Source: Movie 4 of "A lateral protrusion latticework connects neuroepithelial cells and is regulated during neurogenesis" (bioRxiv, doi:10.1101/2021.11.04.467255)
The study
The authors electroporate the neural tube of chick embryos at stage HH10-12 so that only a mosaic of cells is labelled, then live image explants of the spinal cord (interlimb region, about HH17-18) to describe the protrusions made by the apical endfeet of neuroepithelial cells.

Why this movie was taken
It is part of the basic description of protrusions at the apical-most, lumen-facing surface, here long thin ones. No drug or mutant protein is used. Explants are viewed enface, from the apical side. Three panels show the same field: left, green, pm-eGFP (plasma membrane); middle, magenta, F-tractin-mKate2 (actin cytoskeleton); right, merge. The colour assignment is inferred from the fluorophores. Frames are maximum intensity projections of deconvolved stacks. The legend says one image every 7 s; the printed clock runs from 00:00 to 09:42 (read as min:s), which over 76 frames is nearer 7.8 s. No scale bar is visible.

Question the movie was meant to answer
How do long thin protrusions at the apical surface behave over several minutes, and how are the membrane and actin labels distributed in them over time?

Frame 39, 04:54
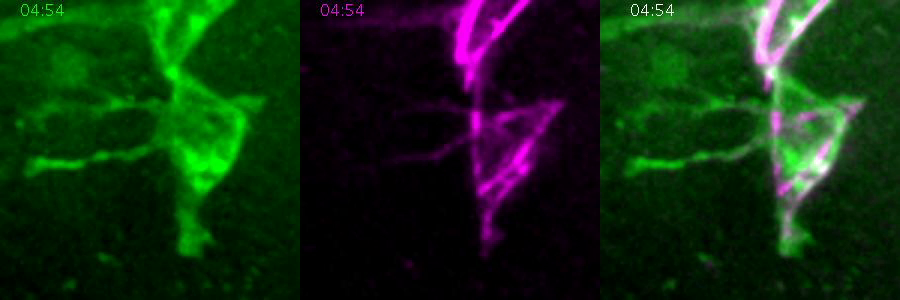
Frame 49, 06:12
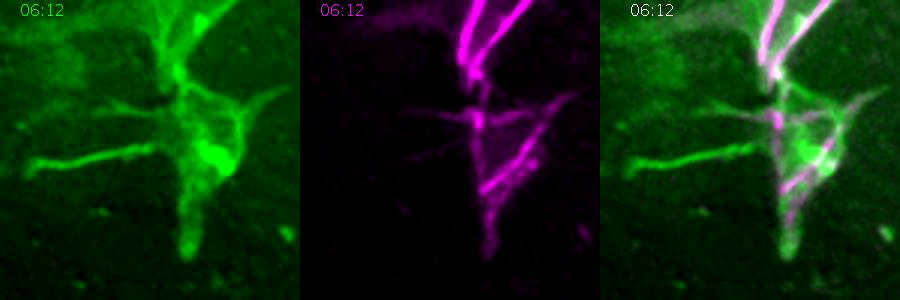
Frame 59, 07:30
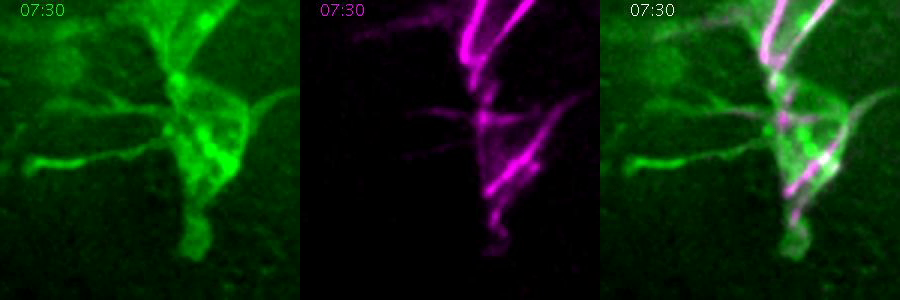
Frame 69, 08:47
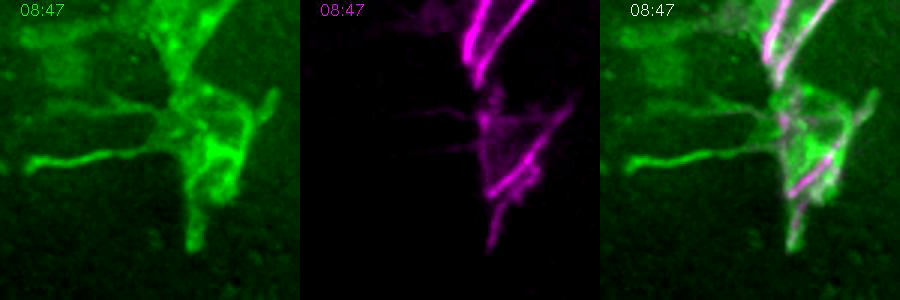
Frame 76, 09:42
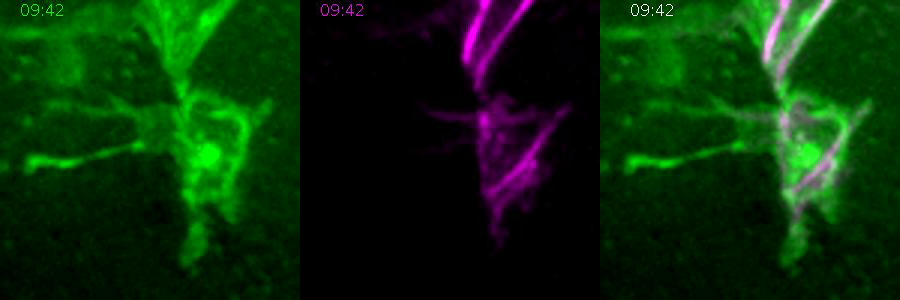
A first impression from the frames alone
Membrane packets travel one after another toward the endfoot along a protrusion whose tip stands still. The frames show pm-eGFP beads separating from the bright distal shaft three times (isolated from 04:23 and moving after 04:54; from 06:28; from 09:03). Each moves toward the cell while the tip holds position, and the shaft thins behind it. No bead is seen moving outward. Actin retrograde flow carrying surface cargo along filopodia is established in other cells, but F-tractin does not report flow here. An alternative is pearling of a fluid membrane tube, with beads drawn toward the cell by a tension difference. If so, the protrusion would be a return path for membrane or captured material rather than only a sensor.

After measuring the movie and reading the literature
Membrane packets slide inward along a lumen filopodium
On the surface of the embryonic chick spinal cord, three bright lumps of membrane left the outer part of one long thin cell protrusion in turn and slid to the cell at about 25-35 nm/s, something the authors already describe, illustrate and measure.

Cells lining the embryonic chick spinal cord put out long thin filopodia over the lumen surface. The first reader saw bright membrane packets travel one after another to the cell along a filopodium whose tip stayed still. That holds: 3 of 3 packets followed moved rootward and none outward, on one protrusion of one cell. Moving phases ran at 24-36 nm/s, with stalls between. Rootward bias on the proximal shaft exceeds shuffled controls in both windows (p=0.002), is absent beside the shaft and reverses when the image is flipped. The tip hardly moves and the endfoot drifts far too slowly to explain it.

The decisive tests of cause cannot be run here: there is no cargo label, drug, tension measurement or unprojected stack. The one available test went against a simple actin account. Actin features on the shaft move rootward in frames 1-29 (p=0.002), before the packets, but no robust motion is found while the packets travel: frames 30-50 p about 0.5, frames 50-76 dependent on the analysis. The actin signal is faint by then, so this does not exclude actin either.

Other measurements narrow the reader's account. The bright distal half shows no directed motion, so travel from the tip is not seen; packets arise at mid-shaft. The inner edge of the bright stretch also recedes tipward at about 15 nm/s in frames 51-60. The shaft behind a packet is dimmer but not measurably narrower. Label is not conserved, and the green channel jumps at frame 30, probably a focus or Z-range change. The upper protrusion of the same cell shows no directed motion.

I prefer carriage of membrane by rearward-moving actin (about 45%), with pearling under a tension difference close behind (30%) and moving bends or focus effects next (15%). Uptake of lumen material is not shown.

None of the four other movies opened has a suitable long apical filopodium. Two sub-apical lateral protrusions tested show no directed motion, agreeing with the authors' 'uniquely' but far too few to establish it.

The observation is the authors' own. The movie legend names retrograde movement of membrane particles, the text gives 20-90 nm/s, Figure 2C marks packets 1 and 2 in this same cell, Figure 2D plots speeds, and the Discussion proposes endocytosis; the journal version repeats it. Rearward carriage along filopodia is established in cultured cells. What remains is a pulsing, partly receding bright boundary in one protrusion, which unprojected stacks would need to confirm.

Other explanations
1. Pearling or tension-driven membrane flow in a tube (about 30%). For: sharp bright/dim boundary, packets pinching off at mid-shaft, stalls, boundary swinging back, no flow in the distal half and no detected actin motion in the packet window; bead formation on nanotubes is established theory. Against: diameter unresolved; no tension measurement. 
2. Out-of-plane bend, inward-moving buckle or focus change as the main cause (about 15%). For: projection of about ten 0.5 um sections, the jump at frame 30, label not conserved, shaft kinks at packet 2, correlation 0.55 with a nearby upper-root window; filopodial buckling is known. Against: compact continuous packets; weak correlation with focus proxies (-0.33, 0.28), endfoot (0.03), distal shaft (0.00), outer part of the upper protrusion (0.07). 
3. Intracellular endosomes or motor-driven carriers inside the filopodium (about 8%): same appearance, no marker. 
4. Whole-cell drift, retraction or stretching (under 2%): far too slow.

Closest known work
Nearest: PMC8995095 (opened passages; published version of the source, J Cell Sci 2022): same movie, observation, speed range and interpretation; nothing in the first reader's observation goes beyond it. PMC2518865 (opened passages): HPV particles carried rootward on filopodia by actin retrograde flow, stopped by blebbistatin; same direction, but bound virus in cultured cells and mechanism tested. PMC8960877 (opened passages): beads carried rootward on filopodia/tethers at 150 +/- 131 nm/s, shafts buckle and coil; mechanism and rival, not neuroepithelium. PMC7018976 (opened passages): theory of beads on membrane nanotubes; bears on pearling. PMC7968926 (opened passages): SHH puncta on cytonemes of cultured cells; its passages describe delivery to the tip. Left as new: only the pulsing and receding bright boundary, and early rootward actin features, in one protrusion.

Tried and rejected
First kymograph used a wrong ridge prior and was discarded for a check. Peak tracking of packets 1 and 2 in a check mixed stalls and neighbouring maxima; moving phases refitted in a check. An earlier statement that actin features also move rootward in frames 50-76 was withdrawn after a check: it depends on window and filtering. 'Packets and actin move together' was rejected as unshown. Drift and saturation rejected as causes. Comparison of shaft brightness before and after frame 30 rejected because of the step. Synchrony with the upper protrusion left unresolved (r 0.55 near the root, 0.07 further out).

